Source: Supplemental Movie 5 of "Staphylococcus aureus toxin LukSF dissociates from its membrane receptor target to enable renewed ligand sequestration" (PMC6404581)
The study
Panton-Valentine leukocidin is a two-part pore-forming toxin. Its LukS component binds the human C5a receptor (hC5aR); LukF is the second component. The authors use single-molecule fluorescence microscopy to follow receptor and toxin in cell membranes.

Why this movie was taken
It shows the toxin channel in live HEK cells stably expressing hC5aR fused to monomeric GFP and incubated with mS*, a LukS mutant (K281C/Y113H) carrying Alexa Fluor 647. The caption mentions no LukF. Red is mS*; the receptor's green channel is not shown. Imaging is by TIRF, which excites only about 100-130 nm above the coverslip, with continuous intense 647 nm laser light that bleaches the dye. Methods give 20 ms per frame and 150 nm per camera pixel; the movie plays in real time. No clock or scale bar is printed. The paper does not identify the large dark and bright areas.

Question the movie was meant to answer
How is labelled LukS distributed on receptor-expressing live cells, and does it move?

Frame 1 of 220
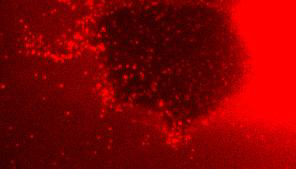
The system is a human cell membrane displaying hC5aR, the receptor that LukS uses to find its targets. In infection, complement fragment C5a signals through this receptor on neutrophils and other myeloid cells; LukS docks there and joins LukF in an octameric, membrane-piercing pore (PMC12052211). These HEK cells carry the receptor as a GFP fusion. With labelled LukS and no LukF mentioned, the movie should probe the binding stage rather than pore formation: where LukS sits and whether it moves.

LukS is already present as discrete foci, so binding probably preceded filming. The paper's receptor-GFP movie, filmed separately, shows what is evidently the same cell: its receptor outline covers the large dark area, the branching tract, the left and lower borders and the lower tip. The dark area is therefore the underside of the main cell body, probably dark because attachment keeps free toxin out, and the tract is a thin receptor-bearing extension. Brighter LukS foci are about three times denser in the tract and left border (roughly 0.4 per square micrometre) than beneath the body (0.13), although the receptor signal in the tract is no stronger than beneath the body; easier toxin access there is a likely reason. Foci farther out lie where no receptor shows, so they are probably toxin stuck to glass. The receptor-bearing cell reaches under most of the saturated region, so a separate neighbouring cell is unlikely there, but the source of that light is open. A single frame cannot show whether foci move.

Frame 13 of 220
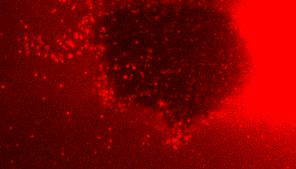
LukS already shows two behaviours over this interval, about a quarter of a second if each movie frame is one 20 ms exposure. Most brighter foci beneath the cell, in the border clusters and on the glass keep their positions, so the field has not drifted. On the cell, however, about one in seven of the foci that can be followed shifts by more than 0.3 micrometres, and on the receptor-free glass none does. That contrast is what toxin carried by membrane receptors should show: some LukS rides receptors that wander, while the rest is probably held on confined or clustered receptors. The smallest shifts could still be neighbouring dyes switching on and off.

The clearest change is in the branching tract, where the nearly continuous lower band gradually breaks into separate foci while some bright ones persist. Alexa Fluor 647 bleaching within crowded clusters is the likeliest cause, revealing fewer emitters rather than less bound toxin. Local movement or unbinding could also contribute.

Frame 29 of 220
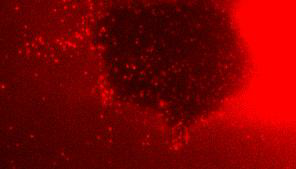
Labelled LukS is losing visible emitters one focus at a time, and losses are easiest to read on the glass. Several micrometres outside the left border, one focus holds its place and nearly all its brightness through most of the interval, then fades out within about 0.1 s; two others farther out fade or disappear. Loss without prior wandering fits bleaching of one or a few Alexa Fluor 647 dyes, although unbinding would look the same.

The same process probably thins the branching tract, where the lower row loses several bright foci while neighbours remain in register, strengthening the earlier bleaching explanation. The cluster at the lower left border also persists, so LukS there is still held, probably on confined receptors. Near and beyond the tract a few foci appear, which could be newly landed toxin or dyes recovering from a dark state.

Most LukS on the cell stays within a fraction of a micrometre, but roughly one followed focus in nine shifts farther than 0.3 micrometres, and none on the glass does. A slowly mobile, receptor-bound fraction is therefore likely.

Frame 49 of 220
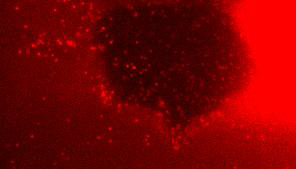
Labelled LukS keeps going dark faster than it is replaced, and most of the toxin that stays visible is still held in place. Over about 0.4 s, the branching tract loses many foci, especially where it meets the cell border, and the upper part of the left border cluster and the lower tip of the footprint also thin. The lower left cluster keeps a bright core, as expected if crowded sites hold more dyes and outlast single emitters. Bleaching remains the likeliest cause, with unbinding not excluded.

Beneath the cell, two neighbouring bright foci stay in register throughout while many around them fade, so at least some LukS there is immobile, probably on confined or clustered receptors. A minority of followed foci on the cell, about one in seven, shift by more than 0.3 micrometres, so the held sites sit among slowly moving toxin.

Signal also appears: a focus lights up just inside the left border about halfway through and then stays put. It could be LukS arriving and binding, or a dye leaving a dark state. The dimmest foci remain untrackable.

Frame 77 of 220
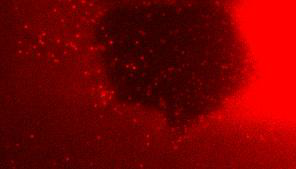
LukS now appears as a sparser set of emitters, most of them stationary and some slowly mobile, and loss slows during this roughly 0.56 s. Most of the visible thinning comes early: within about 0.3 s the brightest patch on the cell side of the branching tract resolves into separate foci, and the cluster at the footprint's lower tip fades. The tract then changes little. This fits a crowded patch holding several dyes that bleach in turn, leaving fewer emitters each time, although unbinding remains possible.

On the glass below the cell's lower left, two neighbouring foci go dark without moving, the second more than 0.2 s after the first, as expected of independent emitters. The lower left border cluster flickers but keeps its bright core, and the bright pair beneath the cell stays in register, so LukS there is held, probably by confined receptors.

Elsewhere beneath the cell LukS does travel: one focus brightens and shifts about 0.7 micrometres in 0.3 s, and about one followed cell focus in six moves more than 0.3 micrometres, against none on the glass. This fits toxin riding a slowly diffusing receptor, though an exchange between close emitters could mimic one such path.

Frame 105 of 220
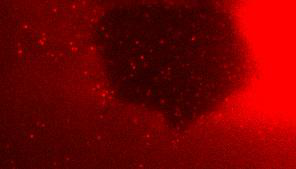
LukS goes on losing visible emitters, and now even the held toxin beneath the cell starts to drop out. One of the bright pair stays in register for about 0.3 s, then vanishes within roughly 0.1 s. Its partner dims but keeps its place, and a nearby focus toward the cell interior stays bright. This separate loss suggests independently bleaching dyes on confined receptors, although one LukS unbinding would look the same. A focus just inside the left border likewise goes dark within about 0.1 s without first moving away.

Close to that pair another focus is not anchored: it slides about 0.6 micrometres in 0.4 s. About a quarter of the cell foci that can be followed shift by more than 0.3 micrometres in this interval, and none on the glass does, so held and slowly mobile LukS coexist under one cell.

The tract thins further, but a few foci near its cell end fade and then brighten again at or close to their earlier positions, hinting that dye blinking contributes. The lower left cluster weakens into separable foci, consistent with several dyes bleaching in turn.

Deeper beneath the cell, a bright focus appears in about the last 0.2 s. It could be newly arrived LukS or a recovered dye.

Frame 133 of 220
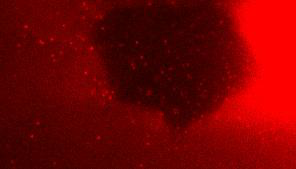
LukS beneath the cell shows both behaviours side by side. The bright focus that had just appeared deep under the cell stays in one place for about 0.2 s, then goes dark within roughly 0.1 s, so this LukS was probably held, whether it had newly bound or its dye had recovered. A second focus, also beneath the cell, dims, recovers and ends about 0.6 micrometres from where it began, as slowly diffusing receptor-bound toxin would, although two emitters exchanging brightness could look similar. Over the whole cell about one followed focus in five shifts this noticeably; on the glass none does.

Visible emitters are partly replaced as they disappear. In the tract, the pair near the cell border dims and a focus at the far end is lost late, while a new focus lights up about 0.4 s in and persists. On the glass well below the cell, a faint focus brightens in place late while its neighbour about 2 micrometres away keeps its own level, so these are independent emitters. Dye blinking or new binding could supply such signals, and on bare glass receptor need not be involved.

The lower left cluster loses brightness, but a focus just above it on the border holds its position throughout.

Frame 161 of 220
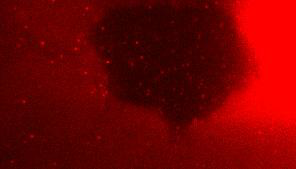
LukS in the tract shows why this population cannot be read as simple one-way loss. At its far end, an elongated spot brightens within about 0.1 s, gains a close neighbour that lasts only 0.1-0.2 s, then shrinks to one rounder focus. Several fixed emitters switching on and off would do this, and the slight shift in the spot's centre would then be loss of one emitter rather than travel. Dye blinking fits such short visits, though brief toxin binding is possible.

At the left border, a long-lasting focus goes dark in the last 0.1 s. A newcomer just inside the footprint is already visible before that loss and then brightens, so LukS did not hop from one site to the other.

Beneath the cell, two foci near its left side are found in register about 0.56 s later, as is another near the upper left border, so some LukS there is still held, probably on confined receptors. Under the side facing the saturated region, by contrast, a focus shifts by about 0.7 micrometres while it brightens, the largest displacement of this interval and a candidate for LukS on a mobile receptor. The lower left cluster thins further.

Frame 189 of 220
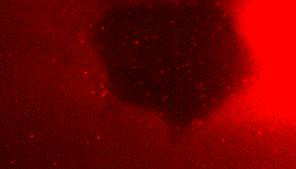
LukS in the branching tract now loses most of its remaining visible emitters, nearly all in place. The focus nearest the cell fades first, within about 0.3 s; the long-lived one at the far end stays fixed, dims, then vanishes within about 0.1 s almost immediately afterwards. One of two faint mid-tract foci brightens at or near its old site for about 0.2 s, then also goes dark, so blinking continues alongside probable bleaching. The tract itself need not have retracted or shed its toxin.

The newcomer just inside the left border lasts about 0.3 s more, then goes dark in place at nearly the same time as the tract foci. Nearby, the lower left cluster and the focus above it persist, so this is loss at individual sites rather than a general dimming.

Beneath the cell, one bright focus near the left side holds its position while its neighbour disappears. A few faint foci light up beside it in the last 0.2 s, and a loose row deeper inside stays roughly in register. These are probably LukS on confined receptors, with the newcomers either newly bound or recovered dyes. Few foci are left to follow, and beneath the cell none travels farther than 0.3 micrometres in this interval.

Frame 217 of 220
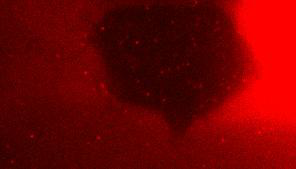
LukS ends the movie mostly at fixed sites, with labelled emitters switching on briefly against continuing loss. Beside the lower left cluster, one focus brightens within about 0.2 s, then fades over the next 0.2 s. On the border above, another is visible for only about 0.1-0.2 s. The cluster itself shrinks to a short, elongated remnant, while the isolated focus outside the border persists throughout. Brief dye recovery followed by renewed darkening or bleaching fits this pattern; short-lived toxin binding remains possible.

Beneath the cell, the long-lived focus near the left side dims and partly recovers in place, suggesting blinking. A brighter neighbour appears, then vanishes within 0.3 s; both are visible together, so the neighbour is a separate emitter. The deeper row also stays roughly in register.

These last survivors are a selected group: the slowly mobile LukS followed earlier has mostly gone dark, and what remains sits probably on confined or clustered receptors beneath the cell, or on glass outside it. The cell therefore carries both held and slowly moving toxin, and fast, dim LukS could still escape detection. The footprint keeps its shape, but about 4.4 s is too brief to test for toxin damage.

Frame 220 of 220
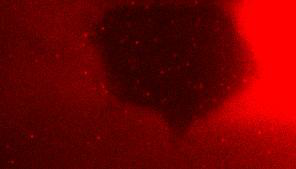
LukS barely changes in these last three exposures, about 60 ms, and the visible toxin stays held in place. The long-lived focus beneath the left side of the cell, the isolated focus outside the border and the ends of the deeper row all remain in register.

The one clear change is at the upper left border, where a faint focus roughly doubles in one exposure and goes on brightening at the same site to the end. A dye leaving a dark state, or a LukS molecule binding there, would both do this; the faint earlier signal slightly favours a site that was already occupied. The lower left remnant dims a little, too little to separate bleaching from flicker.

This interval is too short to reveal slow diffusion, so the evidence for both held and mobile LukS rests on foci followed for longer. The receptor-GFP movie places this border within the receptor-bearing cell, but it was filmed separately, so it remains unproven that each focus marks hC5aR.

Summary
LukS is the docking half of Panton-Valentine leukocidin: it binds hC5aR and normally joins LukF in an octameric pore. With no LukF mentioned, this movie probably shows the bound stage before pore formation.

The paper's receptor-GFP movie evidently shows the same cell, so the dark area is the underside of a receptor-bearing cell and the branching tract is a thin extension of it. At the start, LukS already forms foci, crowded along the left and lower borders and the tract, sparser and mostly dimmer beneath the cell body, and sparsest on glass. By about 1 s the tract and lower tip have thinned strongly. By 2.1 s single foci dominate, and by 3.8 s the tract is almost dark. Foci usually vanish without first leaving, so Alexa Fluor 647 bleaching is the likeliest cause, although unbinding would look similar. Some sites flicker or light up late, through dye recovery or new binding. Meanwhile part of the cell-associated LukS wanders slowly, while toxin on glass does not. The footprint keeps its main outline, so no gross cell response is evident.

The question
Distribution is clear: LukS is concentrated at the borders and in the tract, where brighter foci number about 0.4 per square micrometre, against 0.13 beneath the cell body and 0.06 on glass.

Does it move? Part of it does. About a third of the isolated cell foci that could be followed for 0.2 s or longer (60 of 188) ended more than 0.3 micrometres from where they began; on glass none of 37 did. Beneath the cell the mean squared displacement grows from about 0.006 to 0.1 square micrometres between 0.02 and 0.5 s, while on glass it levels off near 0.01. That corresponds to an effective diffusion of roughly 0.05 square micrometres per second, with a mix of held and mobile foci. Comparably bright foci differ in the same way. The caption also calls the foci mobile. Other sites are fixed: a focus beneath the cell's left side and another near the upper left border keep their positions throughout, and these survivors dominate the end.

Exchange between neighbouring blinking dyes could imitate single paths, faster toxin would escape this tracking, and the compressed copy blurs small steps. The receptor was filmed separately, so binding of each focus to hC5aR is unproven.

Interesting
1. LukS crowds in the branching tract although its receptor signal is no stronger than beneath the cell body. Toxin may simply reach this thin, exposed extension more easily than the attached underside. The enrichment is clear; its cause is uncertain, because the receptor signal depends on membrane height. Simultaneous two-colour imaging with a membrane dye, and adding toxin before the cells attach, would separate these ideas.

2. Held and mobile LukS coexist under one cell. Confined receptors, receptor clusters or toxin wedged against the glass could each hold the fixed fraction. Another chemoattractant receptor, CCR5, likewise mixes Brownian with immobile or confined motion before any ligand is added (PMC9307273), so the mixture need not be caused by toxin. Tracking the receptor before and after LukS, with cells lacking hC5aR as a control, would test this.

3. Some sites regain signal after dimming or losing it. This could mean blinking of one held toxin, or repeated binding at a receptor cluster; I favour blinking only weakly. Washing out free toxin, using a less blinking dye and comparing laser powers would test it.

